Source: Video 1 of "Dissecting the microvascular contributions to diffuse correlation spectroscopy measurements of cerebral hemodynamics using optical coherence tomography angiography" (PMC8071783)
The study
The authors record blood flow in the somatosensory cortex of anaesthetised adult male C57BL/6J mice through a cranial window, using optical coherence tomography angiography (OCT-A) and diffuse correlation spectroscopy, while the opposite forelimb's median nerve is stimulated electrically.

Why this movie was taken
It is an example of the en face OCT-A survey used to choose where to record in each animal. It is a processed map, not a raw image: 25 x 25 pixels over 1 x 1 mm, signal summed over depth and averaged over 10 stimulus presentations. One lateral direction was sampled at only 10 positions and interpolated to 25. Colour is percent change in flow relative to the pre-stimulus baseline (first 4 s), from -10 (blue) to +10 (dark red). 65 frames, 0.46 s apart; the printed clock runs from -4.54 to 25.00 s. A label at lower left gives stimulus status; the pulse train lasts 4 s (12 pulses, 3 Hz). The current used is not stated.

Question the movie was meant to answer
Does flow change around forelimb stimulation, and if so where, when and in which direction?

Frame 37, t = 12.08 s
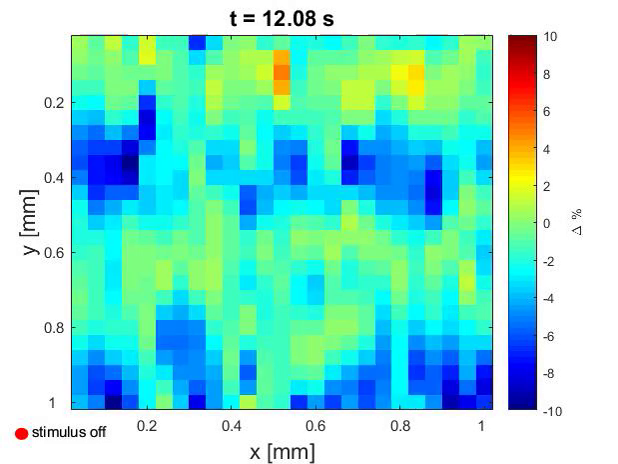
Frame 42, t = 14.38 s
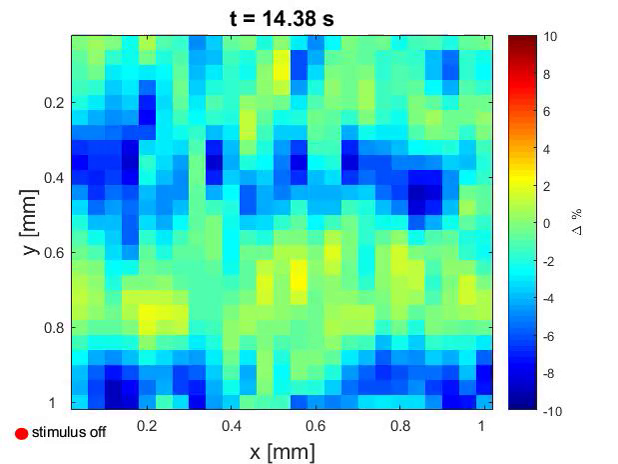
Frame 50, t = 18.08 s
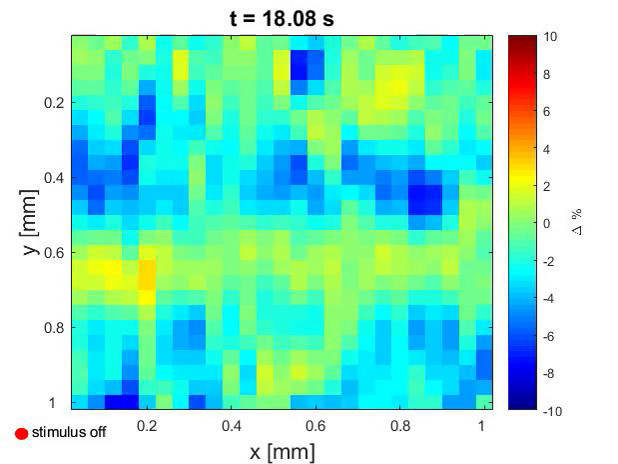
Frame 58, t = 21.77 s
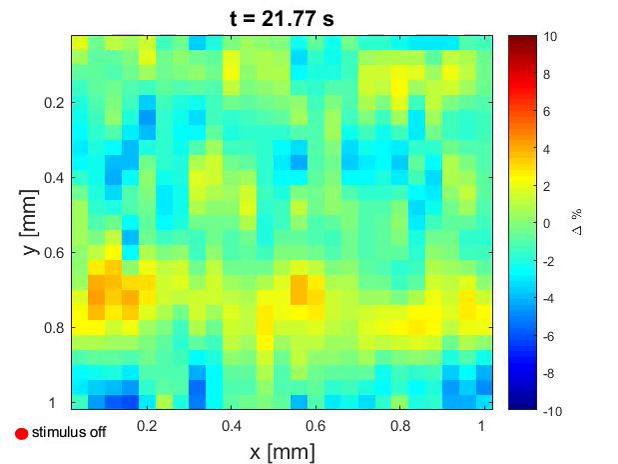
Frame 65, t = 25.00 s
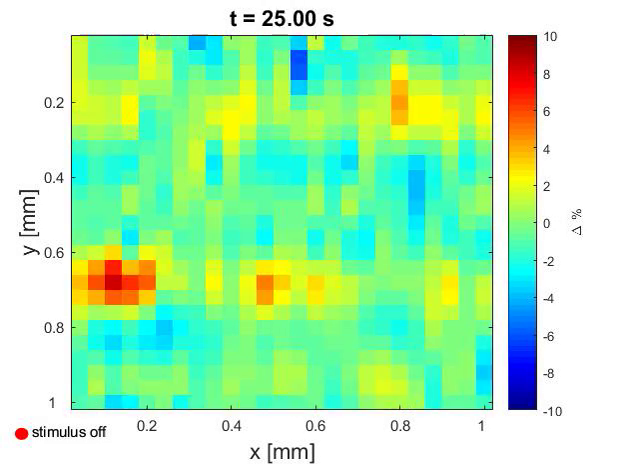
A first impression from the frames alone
Flow rises again in the same evoked territory long after stimulation, nearly to the visible evoked peak. Seen: the territory is near baseline by 7.92 s. It builds from about 17.6 s, reaches roughly 6% at 21.31 s and 8-9% at 25.00 s, and repeats the evoked outline, including the weaker neighbour. It grows as the dips recover. Inference: a reactive arteriole could show rebound dilation or an oscillation whose phase is reset by the stimulus, because unsynchronised vasomotion should shrink when ten trials are averaged. Alternatives are one dominant trial, or motion of a line carrying a strong vessel. Frame-to-frame swings in both patches favour motion for the fast part only.

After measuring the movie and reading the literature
Late flow rise on one mouse-cortex scan line
About 14 s after forelimb stimulation ended, the measured flow signal rose again on one of ten separately recorded scan lines, to about 60% of its evoked size, but this single averaged recording cannot show whether the stimulus, spontaneous fluctuation or slow drift caused it.

First, what cannot be tested: single trials, unstimulated runs, registration and time beyond 25 s are unavailable. The cause of the late rise is therefore open, and everything here concerns one line in one animal.

The map looks like a field seen all at once, but it is ten scan lines recorded one after another, each averaged over ten stimuli and spline-expanded to 25 rows. The strongest territory and its weaker neighbour share one line, and cannot be timed against dips on other lines as though they happened together.

The rise is in the pixels. After an evoked mean of 7.6%, the patch falls to 0.24%, begins to climb at 17.6 s, and averages 4.4% from 18.4 s to the end, about 60% of the evoked response rather than nearly its peak. It occurs on 1 of 10 lines and in 2 of 50 cells. Of seven evoked cells, two end above 2%, both on this line; none of the four elsewhere rises. It exceeds fast frame noise, which cannot stand in for slow drift.

The match to the evoked outline (r = 0.97) says little, because this line's jitter already has that outline (r = 0.88), as do its baseline frames (r = 0.69 to 0.80). That is a property of this line; seven of ten lines lack it.

Two facts weaken a stimulus-locked rebound. The patch climbs from -1.2% to 3.1% before the stimulus, although 11 of 50 cells are beyond 2 SD in that frame, so this is weak. More telling, the cycle does not close: with about 30 s per presentation, the end should lead into the next baseline, yet the two patches end 5.5% and 2.1% above their start, while 48 of 50 cells close within 2%. An unstated gap of a second or more would soften this.

I favour slow variation not locked to the stimulus, at about even odds. Against it, nine lines show no such drift, and the line that rises is the strongest responder. Recovery against a misplaced zero is the next candidate: 14 of 23 dipping cells climb by more than 2%, but none ends above zero. Phase reset is not needed, since a steady ten-second rhythm stays aligned across 30 s intervals.

The paper does not discuss the rise; its printed frames stop at 8.85 s and group traces show no late positive phase. Ongoing fluctuations superimposed on evoked responses are known, and post-evoked oscillations were reported in injured mouse cortex. What is left is one uncontrolled example.

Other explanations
1. Ordinary recovery from an undershoot seen against a misplaced zero (about 25%; overlaps with drift).
For: A climbs 5.1%; selected dipping blocks climb 3.0-5.6% with smoothed r 0.87-0.95. Counted over the map, 14 of 23 cells that dipped below -2% climb by more than 2%. Removing linear drift gives +6.1%, -3.2%, -0.8%, a conventional shape.
Against: A never dips below -2% on average; among the 27 cells that do not, only A and B climb by more than 2%; 0 of 23 dipping cells end above zero. A's half-rise is at 18.1 s, 2-4 s before the others. The drift removal forces the end to zero.

2. Stimulus-locked rebound or phase-reset vasomotion (about 10%).
For: the strongest evoked line is the one that rises; over 50 cells evoked and late levels correlate at 0.71 (0.39 without this line).
Against: 0 of 4 evoked cells on other lines rise; unclosed loop; pre-stimulus climb; no regular cycle. The averaging argument is weak: with 30 s intervals a steady 0.1 Hz oscillation stays aligned without any reset. No phase-locking test is possible.

3. Motion of the line across a strong vessel (about 10%).
For: A and B jitter together (r = 0.62, late 0.71); only axial correction is described.
Against: B/A ratios (evoked 0.67, late 0.59, jitter 0.59) do not discriminate; no registration test is possible.

4. One dominant trial: a form of any of the above; untestable.

5. Decoding, interpolation or repeated-frame artefact: rejected as the cause. Remaining about 5%: something else.

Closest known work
Nearest opened: PMC3488699 (passages). Anaesthetised rodent whisker cortex; responses averaged by pre-stimulus phase differ, explained by linear superposition of ongoing and evoked haemodynamics using null trials. Same: ongoing fluctuations ride on stimulus averages. Differs: haemoglobin imaging, 180-270 trials per animal; no late rise in the passages read. What is left as new here: one uncontrolled example of a sustained late rise in OCT-A on one line, with no new mechanism.
PMC5741992 (passages opened): mouse DCS; before injury peak, undershoot and return to baseline about 10 s later; after cortical impact, 0.1-0.3 Hz oscillations in the ~30 s after the peak with some phase locking. Closest to the phase-reset idea; differs in injury, bulk signal and cyclic form.
PMC11023696 (passages opened): vasomotion entrained by 0.25 Hz visual stimulation, awake mice; continuous rhythmic drive.
PMC13138759 (passages opened): model with delayed myogenic feedback giving under/overshoots and ~0.1 Hz vasomotion; mechanism only.
PMC3681769 (passages opened): basal forebrain stimulation, flow increase then decrease; no late second rise.
PMC7495356 (passages opened): OCT microangiography, whisker stimulation; no second rise found in the passages.
PMC2938927: unavailable, not used. Other search hits: listings only.

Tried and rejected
- First colour decode used the wrong colour-bar columns (error about 198); redone with error 2.8.
- 'All lines have jitter shaped like their evoked response': rejected; strong only on line 6, moderate on 5 and 0. This narrows my own argument.
- Baseline outline r = 0.80 falls to 0.69 without the transient first frame.
- Pre-stimulus climb as unusual: weakened; 11 of 50 cells are beyond 2 SD in that frame, with SDs from 8 frames.
- Amplitude ratios to separate motion from flow: uninformative.
- Respiratory aliasing near 0.5 Hz: no dominant peak (largest 0.37 Hz, 15%); does not exclude motion.
- Movie-wide artefact: fast fluctuations of line means nearly uncorrelated (maximum |r| 0.36), no global late step.
- Undershoot-recovery match: two ramps always correlate; cell counts go against it for A and B.
- Linear-drift removal: end point is imposed.

